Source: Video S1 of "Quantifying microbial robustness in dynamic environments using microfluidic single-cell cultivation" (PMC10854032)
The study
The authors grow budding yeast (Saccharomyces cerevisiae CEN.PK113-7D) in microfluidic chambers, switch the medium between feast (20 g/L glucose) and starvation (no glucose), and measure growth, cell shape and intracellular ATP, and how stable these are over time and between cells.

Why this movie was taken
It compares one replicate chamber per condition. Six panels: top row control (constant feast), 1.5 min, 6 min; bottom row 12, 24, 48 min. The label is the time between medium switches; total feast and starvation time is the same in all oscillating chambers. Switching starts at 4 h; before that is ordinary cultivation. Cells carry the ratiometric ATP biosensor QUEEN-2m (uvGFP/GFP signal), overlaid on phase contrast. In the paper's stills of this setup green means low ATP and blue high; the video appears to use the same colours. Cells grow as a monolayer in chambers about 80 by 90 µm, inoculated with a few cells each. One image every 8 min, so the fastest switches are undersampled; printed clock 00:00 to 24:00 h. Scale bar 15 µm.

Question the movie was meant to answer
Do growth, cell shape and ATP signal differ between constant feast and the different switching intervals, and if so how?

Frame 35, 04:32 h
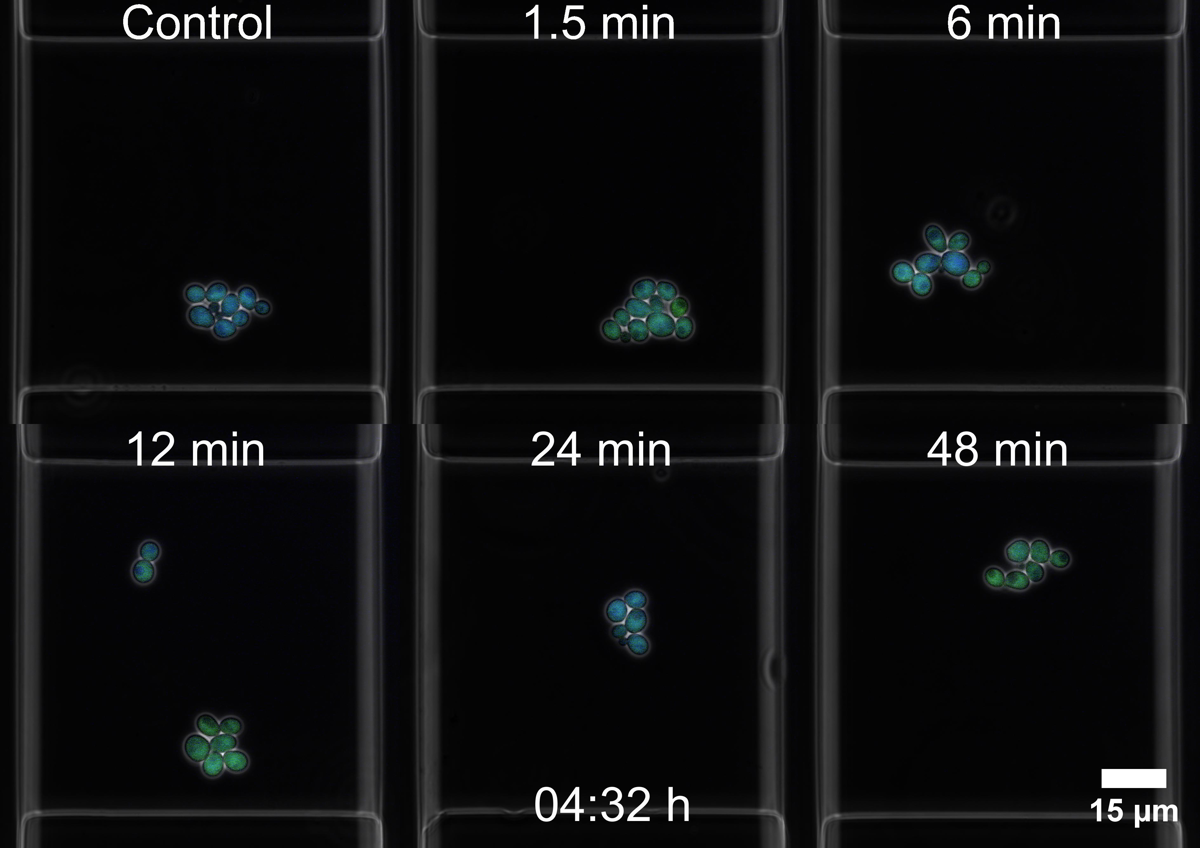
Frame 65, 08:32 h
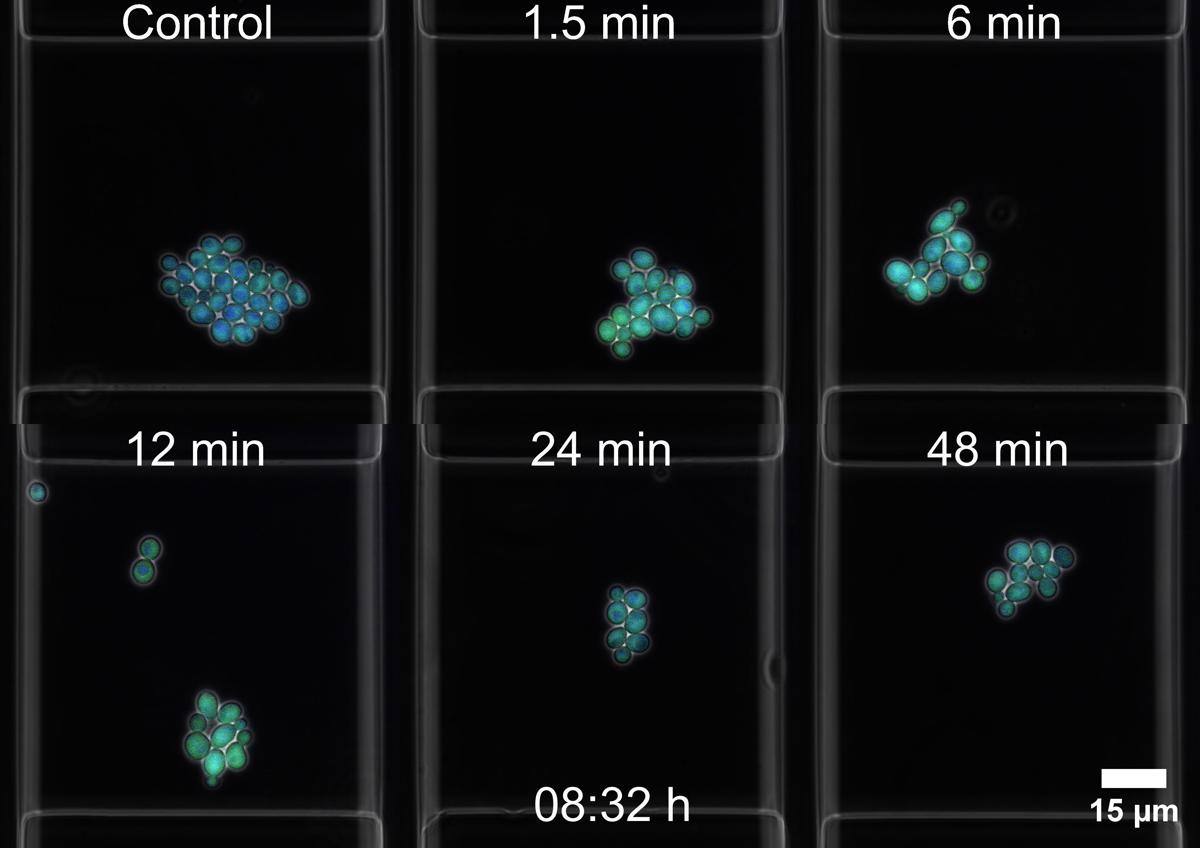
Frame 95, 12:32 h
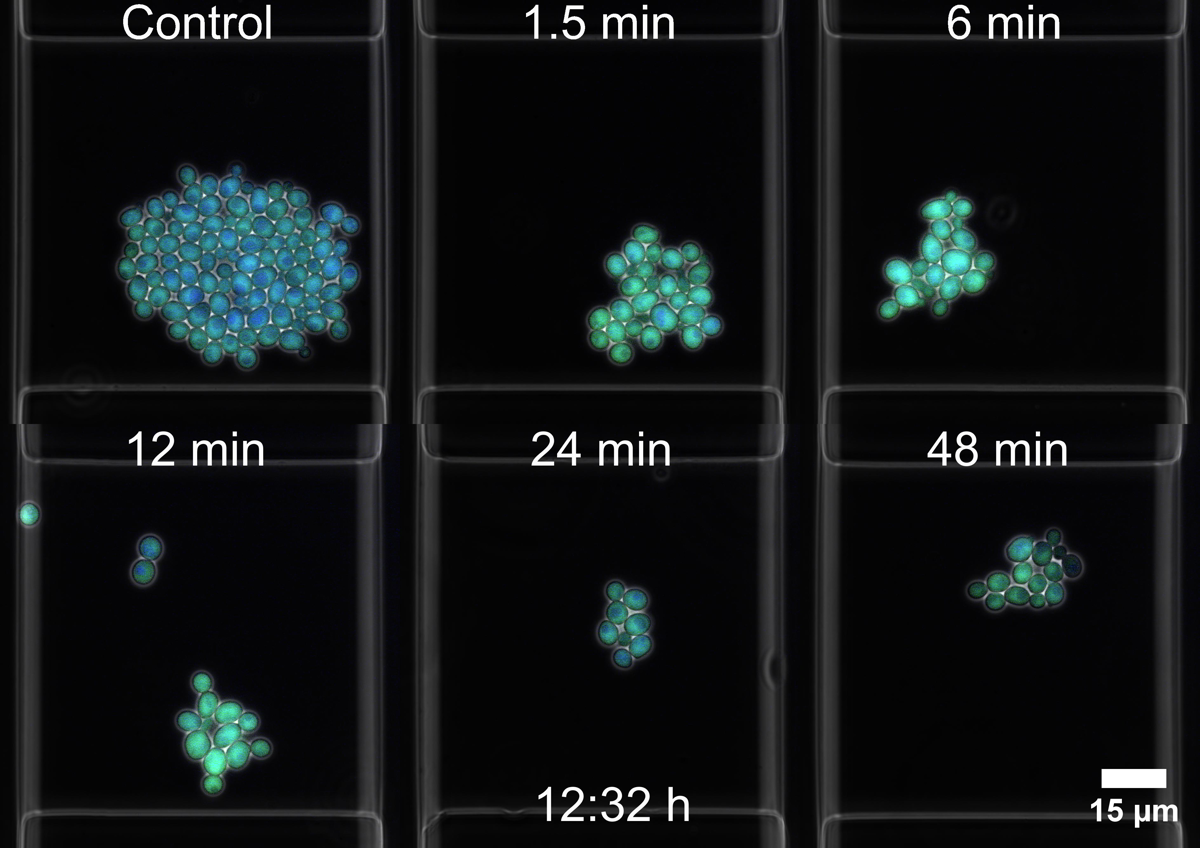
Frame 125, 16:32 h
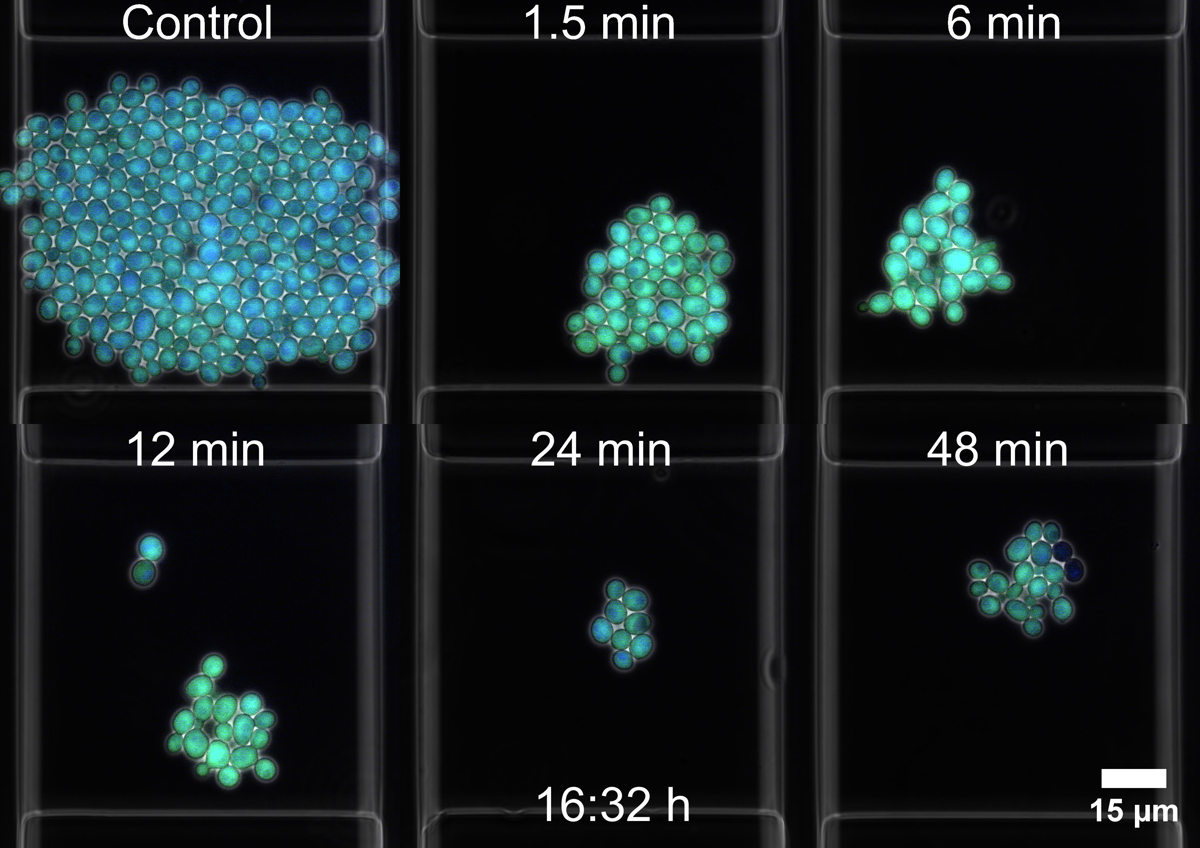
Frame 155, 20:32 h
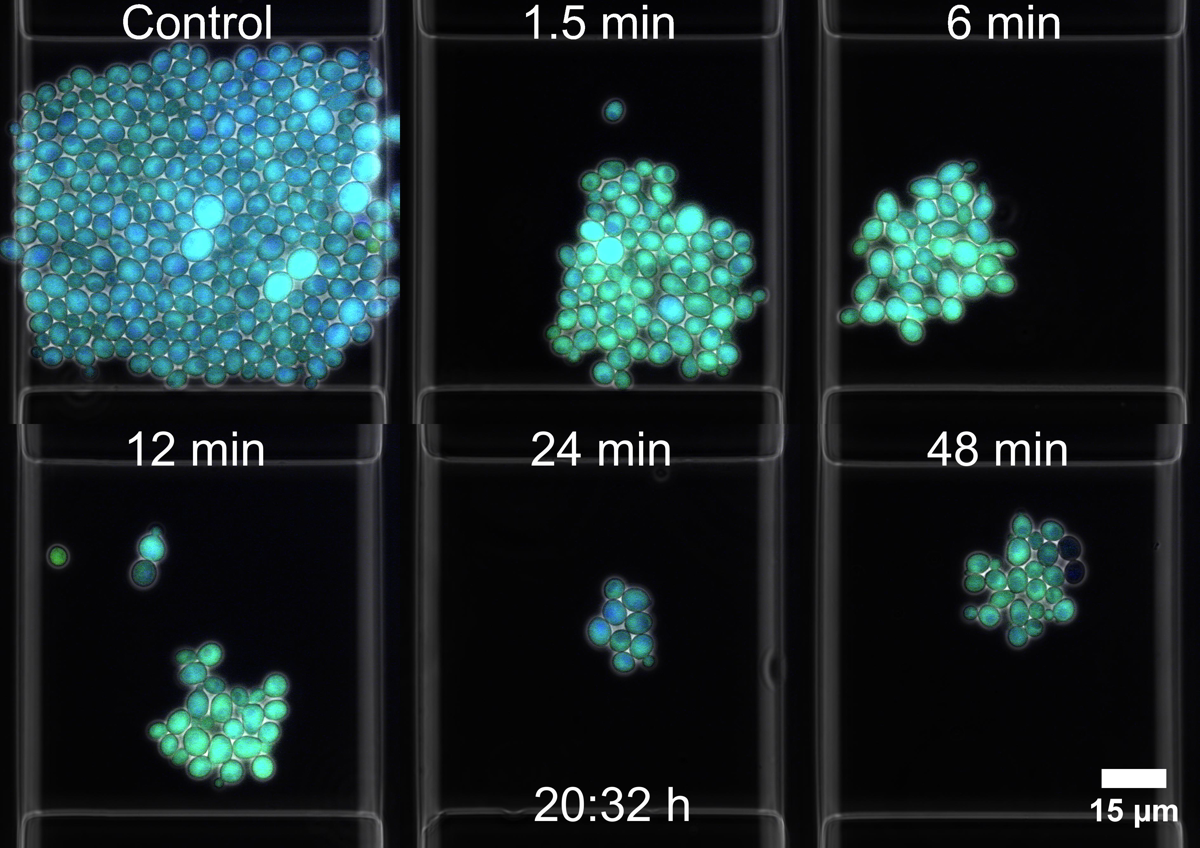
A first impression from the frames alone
Rapidly switched cells cycle through three sensor states; in one, total signal falls although the ratio is not at its lowest. Seen: the 1.5 min colony repeats a three-frame order for about 20 h. Low ratio and bright (04:48, 08:48, 16:24, 21:12, 24:00) is followed by higher ratio and bright (08:32, 16:32, 20:32, 22:32), then by intermediate ratio and clearly dimmer (10:16, 12:16, 15:04, 17:04, 19:52, 21:52). Earlier notes treated this only as a dip and recovery. Sampling a 3 min cycle every 8 min gives nominal phases of 0, 2 and 1 min, so reordered by phase the sequence is low, dim, recovered. Known: sensor abundance cannot fall and return in minutes, whereas glucose withdrawal and refeeding shift yeast cytosolic pH quickly and GFP brightness depends on pH. Inference: the dim state may be an acid pulse, separate in time from the ATP fall. If so, the movie records two physiological waves per cycle, and part of the ratio change may be pH. A display or exposure artefact is unlikely because the control does not dim on the same schedule, but it is not excluded.

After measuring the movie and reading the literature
Yeast sensor dims briefly after glucose returns
In one chamber of yeast switched between sugar and no sugar every 1.5 minutes, the ATP sensor's blue-to-green balance has recovered by roughly half a minute after sugar returns, but both of its colours are then about 20% dimmer than a minute later; the cause, possibly acidity, was not tested.

Yeast switched between glucose and no glucose every 1.5 min are photographed every 8 min, so successive pictures step through the 3 min cycle. The first reader saw three repeating states, one dim. That is real in this chamber. In the same cells the dim picture is 0.76 (green) and 0.79 (blue) of the preceding bright one; both colours fall in about 467 of 487 unsaturated cell-triplets, against about 68 of 916 in the control. A fixed mask agrees. One detail was wrong: the dim state's ratio is not intermediate but equal to or slightly above the bright state's, so ATP by this readout has already recovered. These are relative values from a composite video of one chamber.

When do the states occur? Chamber-wall contrast steps with the medium in the 24 and 48 min panels and gives an independent clock. In the 1.5 min chamber the green state falls in starvation and the dim state in feast, while the bright blue-green state flips from starved to fed medium between frames 104 and 107. Only one order fits: green about 60 s into starvation, dim about 30 s after glucose returns, bright about 90 s after. The seconds are inferred from the nominal programme.

The flip is also a control: the optics under the bright state changed, yet the dim/bright ratio stayed 0.780 then 0.779 in green. Settled feast in slow chambers is not dim. A brief pressure or focus transient is not excluded, since edge sharpness and halo do differ by phase. Linear size changes are under 1% per step but differ by phase, so osmotic change is unlikely rather than ruled out.

The dip recurs in seven 6 min frames placed just after refeeding (0.84 green, 0.87 blue) and in late 24 min cycles, but early 24 min and all 48 min cycles lose mainly blue. Early-starvation frames are dim too in the 6 and 12 min chambers, so dimming is not unique to refeeding.

The ATP swing moves the colours oppositely at near-constant sum; losing both needs something else. Cytosolic acid is the best candidate: closely related cells cycled every 5 min fall from pH 7.1 to 6.4 on removal, and glucose addition gives an acid dip near one minute. But pH was not measured, no QUEEN-2m pH calibration was found, and near-equal loss in both excitations is not a clear pH signature. I put acid at about 50%.

The figures opened plot only the ratio. This is probably a new view of a known pH response; raw two-channel folding, a pH sensor and QUEEN-NA would settle it.

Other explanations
1. Lamp, exposure or display effect (about 3%): the control does not dim (1.02) on the same schedule. Per-chamber display scaling cannot be audited.

2. Medium optics, focus or pressure transient (about 15%): for, wall contrast changes with medium and cell-edge sharpness and relative halo are both higher in the dim frame. Against, dim frames are sharper, not blurred; when min2 crossed from starvation to feast optics the dim/bright ratio did not change (7 frames before versus 6 after: G 0.780 and 0.779, B 0.815 and 0.811); settled feast is brighter, not dimmer, in the 24 and 48 min chambers. A pressure transient lasting tens of seconds is not excluded.

3. Osmotic volume change (about 15%): 20 g/L glucose is about 111 mM and starvation replaces glucose by water. Against, fixed-mask totals fall too. Linear scale changes per step are small (+0.64% into min0, +0.21% into min2, +0.48% into min1, sem 0.04%) but they do differ by phase, and packing could hide shrinkage.

4. Sensor turnover (about 2%): established knowledge, too slow.

5. Another direct effect on sensor brightness, such as ions, metabolites or crowding (about 15%): untested.

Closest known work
Nearest: PMC9790636 (opened). pHluorin in CEN.PK113-5D, microfluidics, 5 min glucose on/off for 850 min; pH 7.1 to 6.4 on removal, recovery on readdition, no adaptation. Same: strain family, regime, timescale. Differs: measures pH directly, no 1.5 min switching, no ATP sensor. Left as new: only that a QUEEN-2m recording shows a both-colour dip in early feast while its ratio has recovered.

PMC7593968 (opened): glucose addition gives a transient pH drop in wild type (pHluorin), minimum about 1 min after addition. Differs: a single pulse to galactose-grown cells.

PMC6516148 (opened): pH falls on starvation; first minutes not measured.

PMC8776715 (opened): toolbox paper with QUEEN-2m and sfpHluorin; no pH test of QUEEN in passages read.

PMC4185378 (opened): original QUEEN, 400/494 ratio responds to ATP; QUEEN-NA does not.

PMC9018071 (opened): QUEEN dynamics in yeast mutants; no channel brightness in passages read.

PMC10793178 (opened): yAT1.03 ATP sensor, different perturbation.

PMC4101510 (not opened, listing): 400 s feast/famine cycles in yeast.

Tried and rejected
Threshold mask area as cell size: shrinks with dimming, replaced by fixed mask and scale fit. Linear unmixing of red: unstable in later frames, not used. Search for non-dimming cells: none met the criterion in the third colony crop after frame 138. Six hand-picked cells were tracked; all fell, but unequally (a blue cell G 182.7 to 129.2, B 185.6 to 152.4; 'nbr_up' only about 12% in both; a partly clipped bright cell about 13%, frames 124-150); some tracks had low match scores (0.62-0.66). Deepening of the dip as sampling drifts: not monotonic (G 0.816, 0.781, 0.781, 0.748, 0.767), not claimed. Isolated cell size: too noisy.

Not possible here: pH sensor, QUEEN-NA, raw channels, 5-10 s imaging.

